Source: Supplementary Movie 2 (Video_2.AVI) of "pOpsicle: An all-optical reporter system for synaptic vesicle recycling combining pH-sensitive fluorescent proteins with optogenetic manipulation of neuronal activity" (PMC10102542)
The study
The authors combine light-gated channels with pH-sensitive fluorescent proteins to stimulate neurons and follow synaptic vesicle fusion and recycling in intact, living C. elegans.

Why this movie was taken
It tests the assay in the RIM interneuron pair. The worm, immobilised with levamisole, expresses the red-light-activated channel ChrimsonSA and the vesicle protein SNG-1 tagged with pHluorin, and was fed all-trans retinal, which the channel needs. (The supplement's legend says "cholinergic neurons", apparently a slip; the main text says RIM.) pHluorin is quenched in acidic vesicles and bright at neutral extracellular pH. Single panel: RIM neuronal extensions in the head, 100x objective, intensity shown with the ImageJ Smart colour table. About 5 frames per second for 90 s; the clock reads min:s. Continuous 590 nm light (40 µW/mm²) is given from 10 to 20 s, marked by a red dot. Scale bar 5 µm.

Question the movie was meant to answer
Does pHluorin fluorescence in RIM change around the light stimulus, and if so where, when and for how long?

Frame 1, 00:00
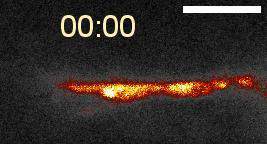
The RIM neuron rests here before stimulation, with SNG-1::pHluorin already marking a stretch of its neurite in the head. RIM is a pair of interneurons that, from other work, release tyramine and glutamate within the nerve ring and help control reversals. Synaptogyrin (SNG-1) spans the synaptic vesicle membrane, and its pHluorin faces the lumen, where the V-ATPase keeps the pH acidic and the fluorophore mostly dark. When calcium entry drives a vesicle to fuse, the lumen opens to neutral extracellular fluid and pHluorin brightens; endocytosis and re-acidification then quench it again. The signal therefore reports the balance between exocytosis and recycling. Retinal-loaded ChrimsonSA will depolarise RIM from 10 to 20 s, testing whether that balance shifts.

At rest, the reporter is uneven: two broad swellings are brightest, joined by a dimmer stretch, with two smaller spots farther along. These are probably presynaptic varicosities rich in SNG-1, though a thicker or better-focused neurite would also look brighter. The resting glow probably combines SNG-1 stranded on the plasma membrane, ongoing spontaneous or tonic release and incompletely quenched vesicles. One frame cannot separate these or reveal the turnover rate, so it serves as the baseline.

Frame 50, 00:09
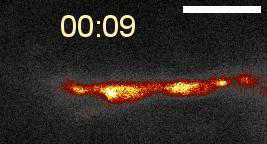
RIM stays close to its resting balance until just before the stimulus, with vesicle fusion and retrieval roughly matched. The two large swellings keep their positions and most of their SNG-1::pHluorin signal for nine seconds. That persistence favours stable, SNG-1-rich varicosities over brief bursts of fusion, although a steady signal can still hide ongoing turnover.

The thinner stretches between the swellings dim modestly, as does the outermost spot, while a small spot at the opposite end of the neurite becomes more distinct. Bleaching of the already bright, unquenched reporter, together with a slight focus or tissue shift, probably explains this. Slow net retrieval is possible but cannot be separated from these.

The blue light that excites pHluorin could in principle open ChrimsonSA too, but this red-shifted channel was chosen to limit that. No sustained brightening appears, so imaging alone is not visibly driving net release, though bleaching could mask a small rise. Any stimulus effect must be judged against this slightly declining baseline.

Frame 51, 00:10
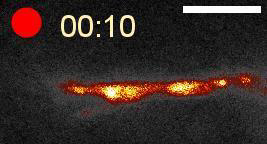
RIM has just come under the 590 nm light, but its SNG-1::pHluorin signal has not yet clearly left the resting balance. Both large swellings keep about the same brightness and position, and the slight sharpening within the larger one and along the faint strand beside it is no more than noise or a small focus shift could produce.

ChrimsonSA probably opens within milliseconds, letting in cations that depolarise RIM and open voltage-gated calcium channels near release sites. The reporter should lag behind this, because each fusion adds only a little unquenched pHluorin to an already bright varicosity, and a visible rise needs many fusions to outpace retrieval. The lack of a clear rise at onset therefore does not show that release has failed. The absence of an abrupt jump along the whole neurite also argues against stimulation light leaking strongly into the recording, so a later, local rise would be easier to attribute to vesicle fusion.

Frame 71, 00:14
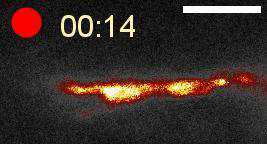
RIM now shows net vesicle exocytosis, with fusion outpacing retrieval along most of the neurite four seconds into the light. SNG-1::pHluorin starts to climb within about a second of light onset and keeps climbing. The larger swelling gains most, as its brightest zone spreads from one spot to most of its width. The second swelling, the bridge, the small end spot and the spot beyond the second swelling brighten too, but less, and the outermost spot barely changes.

Sustained ChrimsonSA current probably keeps calcium channels open, and each fusion adds unquenched reporter to the plasma membrane faster than endocytosis and re-acidification remove it. The larger swelling may hold more release sites or ready vesicles. Signal in the thin stretches could come from SNG-1 diffusing out after fusion or from release there. A smooth rise that begins with the light and reverses the earlier decline argues against both light leak and chance focus drift, though a small focus shift could still contribute, and no retinal-free control is shown here.

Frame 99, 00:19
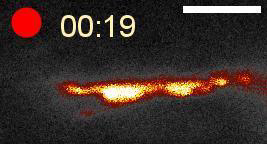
RIM keeps adding vesicle membrane to its surface through the last seconds of light, and the larger swelling remains the main site. Its SNG-1::pHluorin signal climbs steadily, most in the half facing the bridge, until nearly the whole swelling is close to the top of the display range. Its resting hot spot already sat near that limit, so the true gain there is hidden. The second swelling and the bridge also keep rising, by less; the end spot gains only a little more and the outermost spot hardly changes.

A rise that continues nine seconds into the light suggests that ChrimsonSA still drives calcium entry and that vesicles are still available to fuse, probably with reserve vesicles replacing those used first. Retrieval and re-acidification, which typically take seconds or longer, have not caught up. The stronger bridge may be SNG-1 spreading along the plasma membrane, or local fusion. The shared rise suggests that the whole stretch was depolarised, while its unequal size fits local differences in release sites, ready vesicles or retrieval. The neurite also tilts slightly, so focus may add to those differences.

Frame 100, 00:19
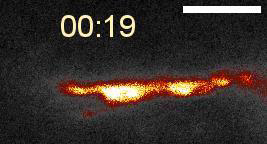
RIM has just lost its light drive, yet the vesicle membrane it added during stimulation is still mostly at the surface. The dot has gone, but SNG-1::pHluorin stays high in the larger swelling and the bridge beside it. The second swelling looks slightly more compact and bright, and the small spot beyond it slightly dimmer, differences no larger than the earlier flicker.

ChrimsonSA probably closes within a fraction of a second, letting RIM repolarise and its calcium channels shut, so evoked fusion should slow quickly. The reporter outlasts the drive because fused SNG-1 stays bright until endocytosis retrieves it and the V-ATPase re-acidifies the new vesicle. Some fusion may also continue while residual calcium clears.

The absence of an instant drop further argues against stimulation light leaking into the signal, although display saturation could hide a small fall in the larger swelling. Retrieval cannot yet be judged; it should appear as a gradual decline from here.

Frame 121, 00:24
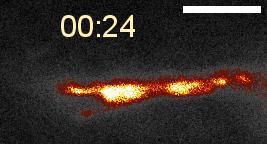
RIM has shifted from net fusion to net retrieval almost as soon as the light ends, though only part of the added signal has gone by 24 s. SNG-1::pHluorin peaks about half a second after the light and then falls. The bridge drops fastest, losing roughly half of its gain within about three seconds, then fades more slowly. The larger swelling starts to decline too, in the half facing the bridge, while its hot spot stays at the top of the display range. The second swelling slips slightly and the end spot hardly changes.

With evoked fusion fading, endocytosis and V-ATPase re-acidification should now dominate. The bridge may fall first because SNG-1 is retrieved there or diffuses back into the swellings, where it could be recaptured. In cultured hippocampal neurons, newly fused vesicle proteins spread within seconds and are then confined and slowly reclustered in the bouton (PMC4598626). Display saturation probably hides some early quenching in the larger swelling. Bleaching or a slight focus shift may contribute, so this is early evidence of recycling, far from complete four to five seconds after the light.

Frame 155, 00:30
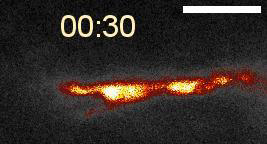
RIM continues net vesicle retrieval, and the larger swelling now plainly loses what it gained during stimulation. The half facing the bridge drops out of display saturation and turns patchy, giving up about half of its SNG-1::pHluorin gain by 30 s, roughly ten seconds after the light. The half facing the small end spot stays brightest. The bridge dims a little further, and the second swelling also loses signal, mainly at its margins while its core holds. The end spot barely changes.

A decline over several seconds, well after ChrimsonSA should have closed, fits endocytosis followed by V-ATPase acidification, though this signal cannot say which step sets the pace. The speed is in the range seen for another vesicle reporter in worm sensory neurons, whose signal decays with time constants of about 8 s in ASH and 18 s in AWC (PMC5705214). The bright half may retain more stranded SNG-1 or retrieve it more slowly, but saturation there hides part of its change. Because the bridge falls alongside the swelling, SNG-1 returning from the bridge cannot be the dominant effect now. The faint side strand and outermost spots also dim slightly, so bleaching or a small focus shift probably contributes.

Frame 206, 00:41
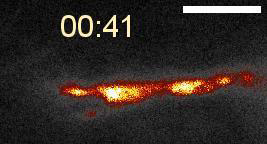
RIM continues net retrieval about twenty seconds after the light, with the larger swelling drifting back toward its resting pattern. The half facing the bridge keeps losing SNG-1::pHluorin signal, gradually and with some flicker, until about four-fifths of its gain has gone and the brightest zone has shrunk to the spot nearest the small end spot. The thin neurite between that swelling and the end spot also dims. The second swelling and the end spot slip a little, although the second swelling's core stays bright.

Surface SNG-1 is probably still being endocytosed and re-acidified where most was added, so the place that gained most also loses most. The persistent bright spot probably reflects the resting surface or unquenched pool seen before stimulation rather than vesicles that failed to recycle.

The far larger loss in one half of a swelling than in its neighbours argues against uniform bleaching as the whole cause. The faint side strand breaks down to an isolated spot, however, and the neurite keeps tilting slightly, so bleaching or focus still contributes, and this decline cannot be read as a pure recycling rate.

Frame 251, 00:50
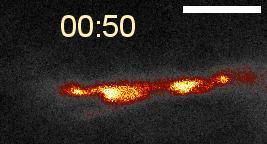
RIM has slowed to a near-balance of fusion and retrieval thirty seconds after the light, so most of the visible recovery has probably already happened. The larger swelling loses only a little more SNG-1::pHluorin signal, with its brightest zone still at the spot nearest the small end spot. The bridge also dims slightly, and the second swelling stays bright and flickers without a trend.

A fast-then-slow decline would fit endocytosis and V-ATPase acidification removing most of the extra surface SNG-1, leaving a pool sustained by resting release and stranded protein. Slower retrieval of a remaining fraction could look the same.

The thin neurite joining the larger swelling to the end spot becomes more continuous again, so its earlier dimming was probably focus or flicker, not retrieval. The side strand and outermost spot fade further, again pointing to a small focus shift or bleaching, so the slight late decline is weak evidence of recycling.

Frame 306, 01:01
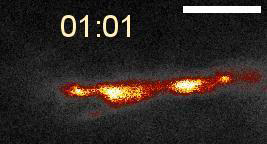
RIM has settled into a plateau, with fusion and retrieval closely matched forty seconds after the light. Over these eleven seconds SNG-1::pHluorin flickers in the larger swelling without a trend, and its brightest zone stays at the spot nearest the small end spot. The second swelling, the bridge and the end spot also hold their levels.

This weakens the idea that a sizeable fraction of the added SNG-1 is still being slowly retrieved, since that should keep the larger swelling falling. Most of the visible recovery therefore probably took place within about twenty to thirty seconds of the light ending. What remains bright is probably the resting pool, sustained by tonic turnover and stranded SNG-1, although a small, very slowly cleared remnant would be lost in the flicker.

The outermost spot and side strand also stop fading steadily, so bleaching is slow here and their earlier dimming may have owed more to focus.

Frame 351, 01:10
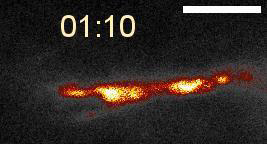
RIM stays on its plateau, with vesicle fusion and retrieval still roughly matched fifty seconds after the light. SNG-1::pHluorin in the larger swelling keeps its brightest zone nearest the end spot. A second, weaker concentration stands out in the half facing the bridge at 70 s, but only within the range of the earlier flicker. The second swelling and bridge also show no lasting trend.

The end spot loses some of its bright core and looks more drawn out. Because the whole neurite shifts slightly along its length by 70 s, a small tissue movement or focus change probably contributes, and local retrieval cannot be inferred.

The longer plateau strengthens the view that the resolvable recovery is over and that the remaining signal is mostly the resting pool. It does not show that vesicle cycling has stopped, since balanced turnover would look just as steady.

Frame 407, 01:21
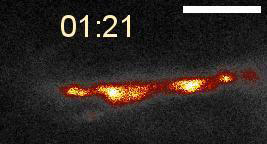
RIM's reporter slips below its earlier plateau a minute after the light, but the loss is shared along the neurite and probably does not mark a new round of retrieval. Between about 70 and 77 s SNG-1::pHluorin dims modestly in both large swellings and the bridge, then holds. The larger swelling keeps its brightest zone nearest the end spot, and the overall pattern is unchanged.

The second swelling moves slightly away from the larger one and the end spot shifts the other way as this happens, so tissue movement out of focus, with slow bleaching, is the likeliest cause. A last trace of retrieval could add to it, but the main recovery had levelled off well before, and retrieval would not be expected to resume in every part at once.

The end spot dims with the rest and then regains a distinct bright core. This supports the earlier view that its fading came from tissue movement or focus rather than local retrieval.

No second rise appears in the swellings, so RIM shows no sign of a delayed burst of release large enough to detect. The evoked response thus appears confined to the stimulus and the recovery that followed, with the remaining signal probably the resting pool.

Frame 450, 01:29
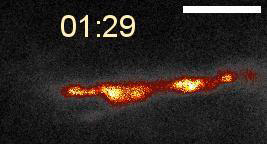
RIM ends the recording with vesicle fusion and retrieval roughly matched, seventy seconds after the light. SNG-1::pHluorin flickers in the second swelling and drifts down only slightly at the larger swelling's hot spot, at a pace that bleaching could explain. The end spot again looks drawn out, and the faint side strand lies at the edge of detection.

Across the movie, the answer to the question is yes: RIM's reporter rises during the light, most in the larger swelling and less in the second swelling, the bridge and the end spot. It peaks within a second of the light ending, then falls at once, fastest in the bridge, and has largely levelled off twenty-five to thirty seconds later. This fits evoked exocytosis followed by slower endocytosis and re-acidification, with a resting pool remaining. The second swelling's weaker response suggests that release or retrieval differs between varicosities, though saturation hides part of the change in the brightest spots. Without a retinal-free control here, dependence on ChrimsonSA is inferred, and tissue tilt, focus and bleaching keep the recovery time approximate.

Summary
RIM packs neurotransmitter into acidic synaptic vesicles, where the pHluorin on SNG-1 is quenched. Fusion exposes it to neutral extracellular fluid and brightens it; endocytosis and V-ATPase re-acidification quench it again, so the signal reports the balance between fusion and recycling. At rest (0–10 s), two large swellings, probably presynaptic varicosities, hold most of the visible reporter, and the thin stretches dim slightly. Within about a second of the light coming on, the signal starts to climb, most in the larger swelling and less in the second swelling, the bridge and the small end spot. It climbs throughout the light. This fits ChrimsonSA depolarising RIM, calcium entering and fusion outpacing retrieval. The signal peaks within a second of light-off and falls at once. The bridge loses about half its gain in three seconds; the bridge-facing half of the larger swelling takes about nine. Recovery levels off by about 47–50 s and a flickering plateau follows, probably balanced turnover plus stranded or unquenched SNG-1. A modest shared dimming at about 70–77 s accompanies tissue movement and is probably focus and bleaching.

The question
Yes: SNG-1::pHluorin rises in RIM during the light along most of the visible neurite, chiefly in the larger swelling; the outermost spot barely responds. The rise is detectable by about 11 s, peaks near 20–21 s, is half reversed in the most responsive region by about 30 s and has largely levelled off by 47–50 s. There the decay has a time constant of roughly 11 s on the display scale, between those of another vesicle reporter in the worm's ASH (8 s) and AWC (18 s) neurons (PMC5705214). Saturation, bleaching and slow tilting of the neurite make sizes and times approximate. The companion recording of the cholinergic nerve cord, under the same light, also brightens and recovers, which supports a real response. One RIM recording without a retinal-free control cannot prove that the rise depends on ChrimsonSA.

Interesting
First, both large swellings respond, but unequally. They could differ in release sites, ready vesicles or retrieval speed, or belong to different overlapping RIM processes. I am moderately confident of the difference, less of its cause, because saturation and tilt distort it. Raw intensities, an active-zone marker and calcium imaging in the same neurite would test it.

Second, the bridge falls fastest just after the light. SNG-1 may spread from release sites and return for recapture, as vesicle proteins disperse and recluster in hippocampal boutons (PMC4598626), or be retrieved locally. Confidence is low, because focus could contribute. Photobleaching the bridge during stimulation, or repeating this in endocytosis mutants, would separate these.

Third, within the larger swelling, the half facing the bridge gains and loses most visibly, while the resting hot spot near the end spot persists. The hot spot may hold stranded surface SNG-1 or unquenched compartments, but it saturates during the light, so its own response is partly hidden. Brief extracellular acidification, in a dissected preparation, would quench surface reporter only; ammonium would reveal the acidic pool.

